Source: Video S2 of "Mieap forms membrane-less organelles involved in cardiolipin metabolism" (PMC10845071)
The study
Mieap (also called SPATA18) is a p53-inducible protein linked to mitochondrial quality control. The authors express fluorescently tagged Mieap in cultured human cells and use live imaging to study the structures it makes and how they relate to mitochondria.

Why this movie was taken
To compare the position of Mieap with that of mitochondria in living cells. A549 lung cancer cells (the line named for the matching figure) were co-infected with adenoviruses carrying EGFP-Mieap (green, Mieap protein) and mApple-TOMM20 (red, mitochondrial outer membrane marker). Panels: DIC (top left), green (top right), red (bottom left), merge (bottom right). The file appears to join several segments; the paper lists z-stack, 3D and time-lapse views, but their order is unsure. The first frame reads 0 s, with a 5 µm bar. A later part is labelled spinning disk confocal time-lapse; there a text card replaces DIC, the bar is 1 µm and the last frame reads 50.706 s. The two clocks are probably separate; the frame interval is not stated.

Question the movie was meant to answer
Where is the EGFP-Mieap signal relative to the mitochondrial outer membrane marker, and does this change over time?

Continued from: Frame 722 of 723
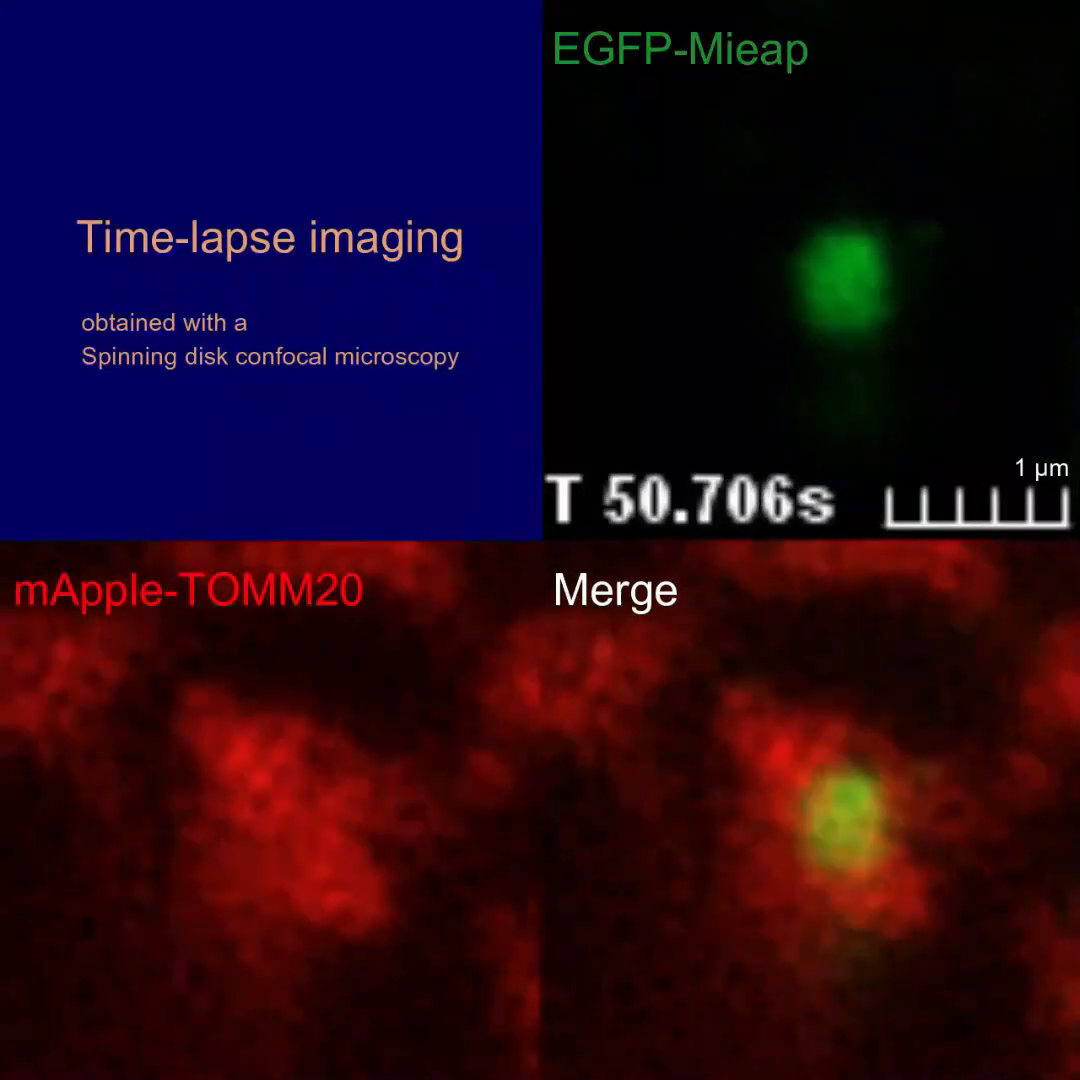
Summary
Mieap, supplied here by adenovirus, collects in compact bodies up to about 0.5 µm across, and little appears diffuse in the cytosol of these A549 cells. TOMM20 marks the outer membrane of the mitochondria, which crowd beside the probable nucleus, and most Mieap foci lie within or against that mass. In the first close time-lapse (0 s to 2 min 8 s), most foci hold their places while mitochondria reshape. Z-stacks then show separate bodies at different depths, with TOMM20 bordering some and lying above or below others, while many mitochondria carry no visible Mieap. In the wider time-lapse (6 s to 1 min 54 s), the brightest foci again stay put. In a sparse region, one body travels with its mitochondrial partner through a reversal of direction in the first 51 s; after that the TOMM20 and overlay images replay earlier ones, and only the Mieap image continues, to 1 min 41 s. The last body (0.251 to 50.706 s) barely moves as its mitochondrial mass reshapes. Changes between depths are anatomy, not assembly or loss.

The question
The movie answers this partly. Most Mieap foci overlap or adjoin the outer membrane marker, though a few lie in TOMM20-poor gaps or on the nuclear side of the mass (frames 333–425). The association lasts for tens of seconds to about two minutes (frames 333–380, 527–561, 575–613, 663–722). Co-movement in frames 575–613 argues best against chance contact, while TOMM20 patterns around individual bodies shift as mitochondria turn, rearrange or change focus. Frames 615–649 cannot be used for position, because their mitochondrial images repeat. Whether Mieap is inside remains open: frames 489–519 favour enclosure, most clearly the third body with TOMM20 on all sides, whereas frames 463–473 lean toward a body nestled against mitochondria. No continuous membrane can be traced around any body.

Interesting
1. Only some mitochondria carry a visible Mieap body, and many TOMM20-poor centres lack one. I am fairly confident of the pattern, less of its cause. Mieap may select damaged mitochondria, or deposits may form at random under overexpression. Membrane-potential or oxidation sensors, with tagged endogenous Mieap, would test this.

2. Mieap bodies stay single and compact while mitochondria reshape around them. They could be condensates or solid aggregates; shape alone cannot tell, so my confidence in either is low. Photobleaching part of a body would show whether its molecules exchange. Following neighbouring bodies for longer would show whether they fuse.

3. Mieap lies off-centre in several mitochondrial profiles, and in the sparse region it passes from the join between two profiles to an embedded position at about 34–51 s. This was seen once. Mieap might occupy one compartment of a turning mitochondrion, or hold two mitochondria together. My confidence is low to moderate. Fast volumetric super-resolution imaging with inner-membrane and matrix markers, followed by correlative electron microscopy, could decide.

